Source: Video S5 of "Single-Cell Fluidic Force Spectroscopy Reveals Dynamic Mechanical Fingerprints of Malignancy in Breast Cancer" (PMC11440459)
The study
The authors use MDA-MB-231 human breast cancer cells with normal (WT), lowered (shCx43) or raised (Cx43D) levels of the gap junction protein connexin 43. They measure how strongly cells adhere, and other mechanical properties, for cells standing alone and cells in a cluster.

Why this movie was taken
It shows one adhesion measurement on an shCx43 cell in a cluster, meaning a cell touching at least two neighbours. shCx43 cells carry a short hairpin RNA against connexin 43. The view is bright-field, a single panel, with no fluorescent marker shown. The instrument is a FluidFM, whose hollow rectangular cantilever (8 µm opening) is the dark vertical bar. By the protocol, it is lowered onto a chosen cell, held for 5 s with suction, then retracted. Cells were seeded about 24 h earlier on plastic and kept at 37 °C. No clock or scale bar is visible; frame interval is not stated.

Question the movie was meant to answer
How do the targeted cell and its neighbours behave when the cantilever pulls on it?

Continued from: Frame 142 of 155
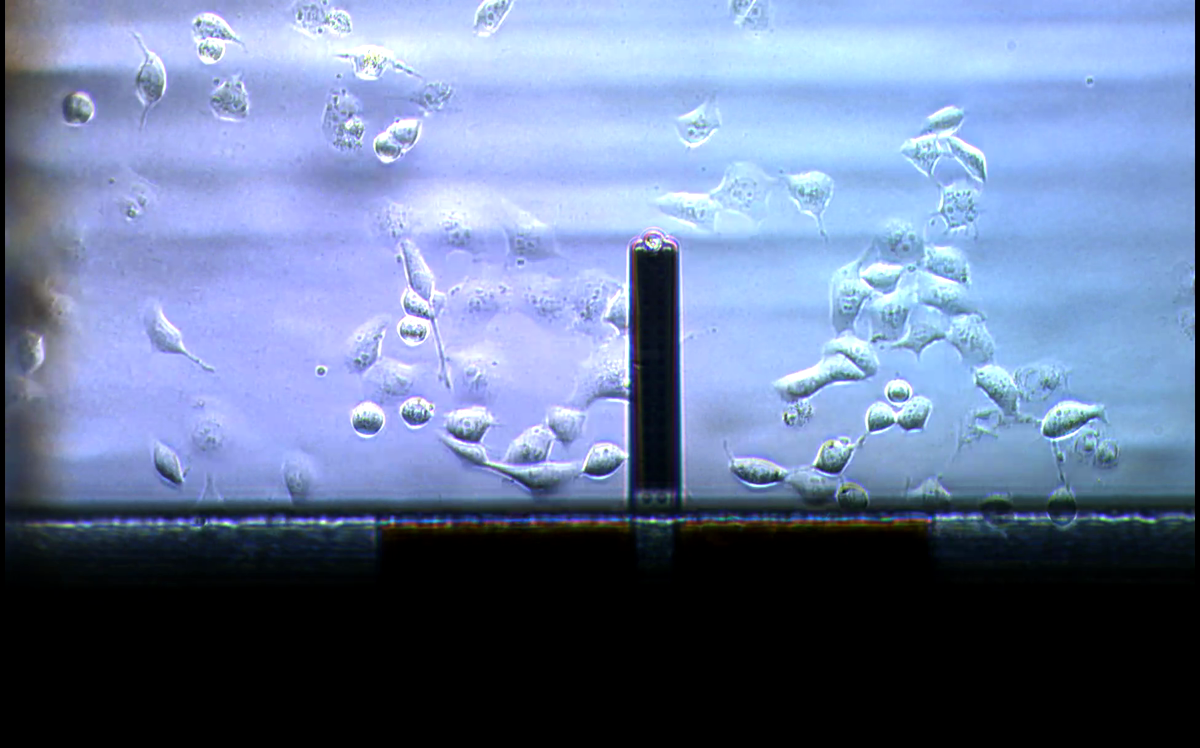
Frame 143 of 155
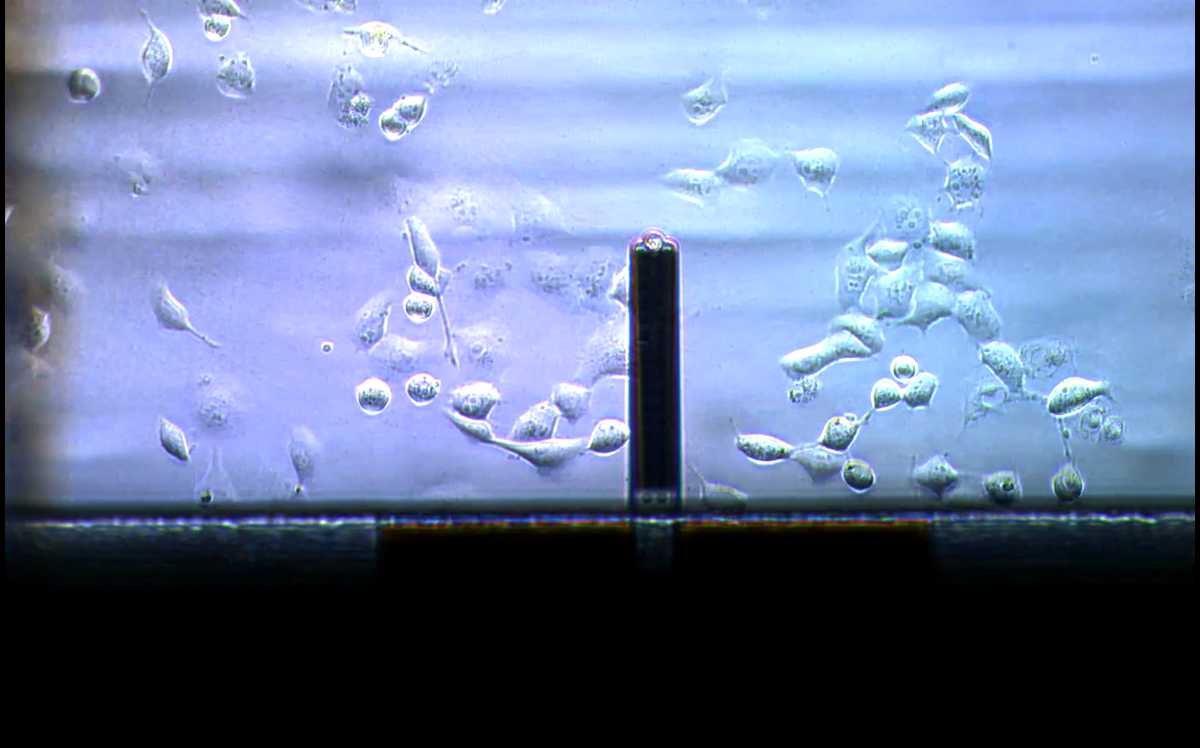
The shCx43 neighbours withstand a further dish movement, somewhat smaller than the last, with their substrate adhesions and mutual contacts intact. Every cell shifts together by the same amount in one frame step. The tapered neighbour, the granular cell and the pear-shaped cell keep their spacing and links, and the cell that lay beyond the tip keeps its angular outline. The bare plastic between them travels too, with no margin spreading into it and no strand leading back to the cantilever.

The large untouched cluster gives a useful comparison. Its thin bridges neither stretch nor snap, and even the bright round cell stays beside its two partners. The movement, and any fluid drag it causes, is therefore too gentle to test these bonds and adds no measure of cell-cell strength.

The irregular material and its dark spot stay inside the ring as bare plastic passes beneath, without trailing strands. They are therefore carried by the cantilever, which fits a captured target fully separated from its group, although no cell outline can be traced.

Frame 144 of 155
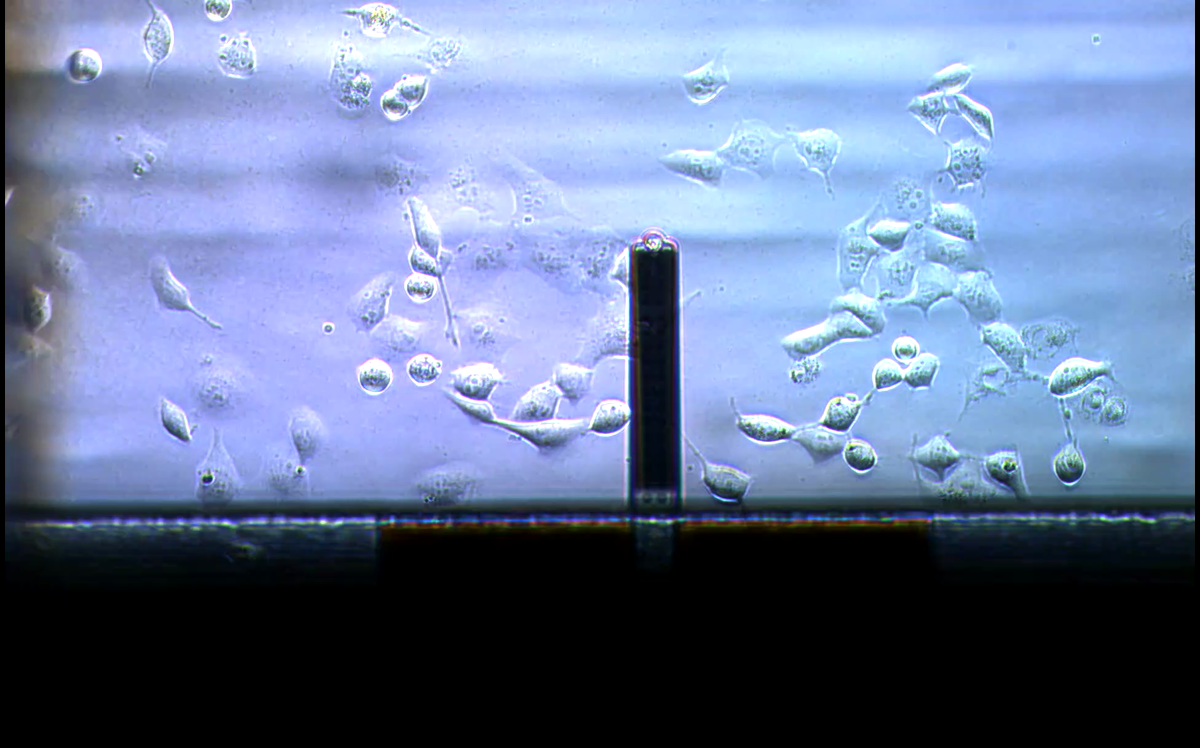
The shCx43 neighbours still hold to the plastic and to one another as the dish carries the whole field past the cantilever by nearly as much as in the previous step. The tapered neighbour, the granular cell and the pear-shaped cell stay joined with the same spacing. The cell that lay beyond the tip keeps its angular shape across bare plastic, so loss of the target has not visibly loosened the group.

The image is sharper now, so fine structures look clearer without having newly formed. The pear-shaped cell shows a thin tail, and the untouched cluster shows smooth concave edges and fine bridges. Such arcs usually mean that contractile actin is pulling between discrete adhesions, and their persistence indicates that this tension is balanced. The round refractile cell also stays beside its two partners.

The irregular material inside the ring stays with the cantilever, with no strand back to the group. This favours a captured, fully separated target, but still does not show its outline.

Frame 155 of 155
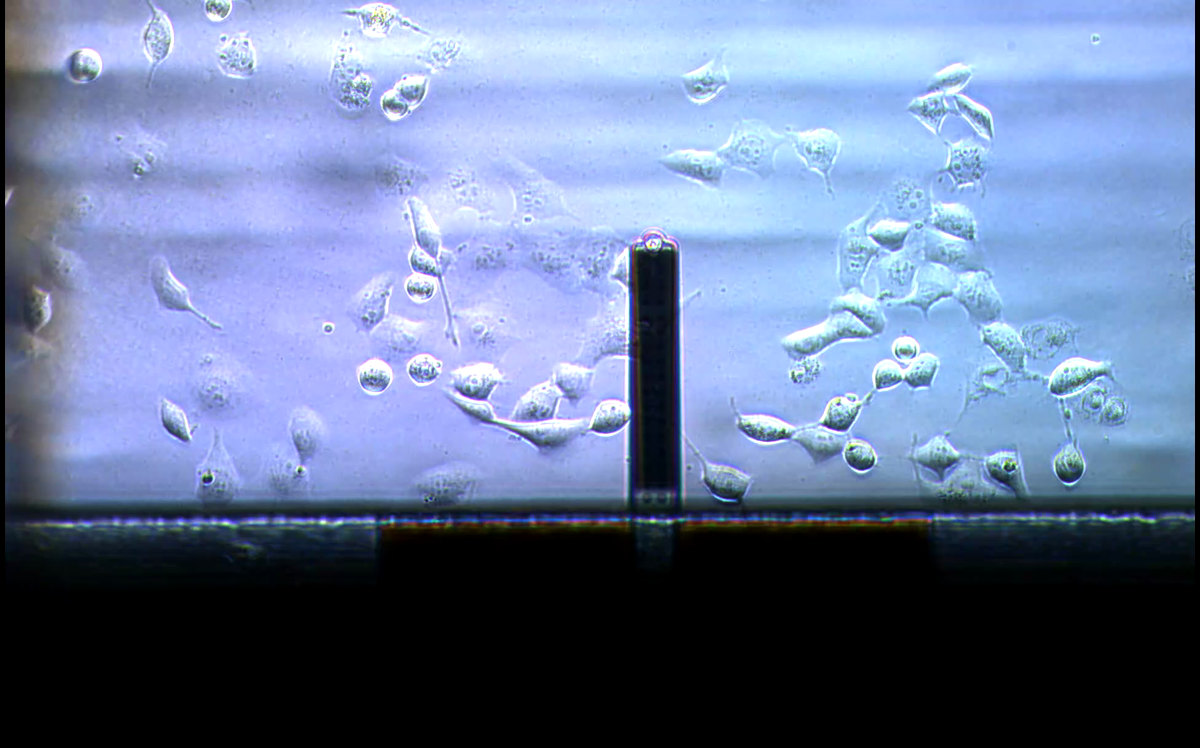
The shCx43 group ends the movie at rest. The dish has stopped, and the tapered, granular and pear-shaped neighbours keep their links while the cell that lay beyond the tip keeps its compact, angular outline. No margin retracts or spreads into the bare gap, so cortical tension and substrate adhesion still balance. Filling that gap would need protrusion and crawling, probably slower than this interval. The distant spindle-shaped cell is also unchanged; only the illumination shifts around it.

The dark spot inside the ring fades while the dish is still, so the material at the opening goes on rearranging. It is probably the captured target, although its outline is never seen.

Overall, the movie best fits a target that came away alone, its contacts giving way before its neighbours' hold on the plastic did, with one neighbour drawing back its freed margin. Weak coupling from low connexin 43 is one possible reason, but strong neighbour anchorage would look the same; separating them needs the force curves and matching WT and Cx43D measurements.

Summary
MDA-MB-231 cells grip the plastic through integrin adhesions tensioned by contractile actin, and grip one another through looser contacts. Pulling one clustered cell tests both. Times are frame numbers only.

In frame 1 the target is mostly hidden under the tip. A flat neighbour touches the tip, and two thin edges emerge opposite. The opening's pattern changes from the start, fastest at about frames 17 to 26, in the way seen when the cantilever is raised in the WT and Cx43D cluster movies. The tip was therefore probably already on the cell.

From about frame 46 the upper thin edge, probably the target's, shortens and is gone by about 70. From about 50 the flank of the neighbour beyond the tip pulls inward, and thin strands span its base and the tip. The last clear strands vanish between about 92 and 100, leaving a smooth, compact, refractile cell clear of the tip. Detachment was therefore probably under way long before the dish moved.

From frame 135 dish movement uncovers bare plastic where the target lay. By frame 142 a tapered neighbour is fully exposed, still joined to the granular and pear-shaped cells. The lower edge was its pointed end. Irregular material stays in the opening as the dish moves, probably the captured cell, but its outline is never seen.

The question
Partly answered. The target probably came away alone. Its site is bare in frames 142 to 155, and no neighbour was carried off or left joined to the cantilever by a visible strand.

The neighbours responded unequally. The flank of the cell beyond the tip drew in by roughly 10 µm (taking the 36 µm cantilever width given for similar probes, PMC5385528) and stayed there, which fits recoil as its contact stretched and broke. The tapered end, granular and pear-shaped cells kept their positions and links.

Contacts with the target therefore failed before the neighbours' substrate adhesions. In other FluidFM work, cells in monolayers also detach through several successive rupture events (PMC5385528), which fits the stepwise loss of edge and strands here. The movie does not show the target's deformation or the moment of final rupture. Neighbours also stay on the plastic in the WT and Cx43D cluster movies, but one movie per cell type, without force curves, cannot attribute the outcome to low connexin 43.

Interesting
1. The neighbour's retraction begins within a few frames of the target's edge giving way and persists to frame 155. It may be contractile recoil or active remodelling after contact loss. I am fairly sure of the shape change and its timing, but not of its cause. Actin and paxillin imaging with and without blebbistatin, plus hold-without-pull controls, would test this.

2. In the small ring of untouched cells beyond the pear-shaped cell, one cell narrows into a spindle between frames 46 and 127, losing about a tenth of its visible area, and its contact with its partner thins. Spontaneous motility therefore operates on this timescale and could contribute to observation 1, although it would not explain the strands to the tip. I am fairly sure of the change. Timed recordings of unprobed clusters would give the baseline.

3. Long thin strands join some separated cells in frame 155. They could be retraction fibres, remnants of division or nanotube-like bridges. Their presence is clear, their identity is not. Membrane and actin labels, focal height and dye transfer, compared across connexin 43 levels, would distinguish them.

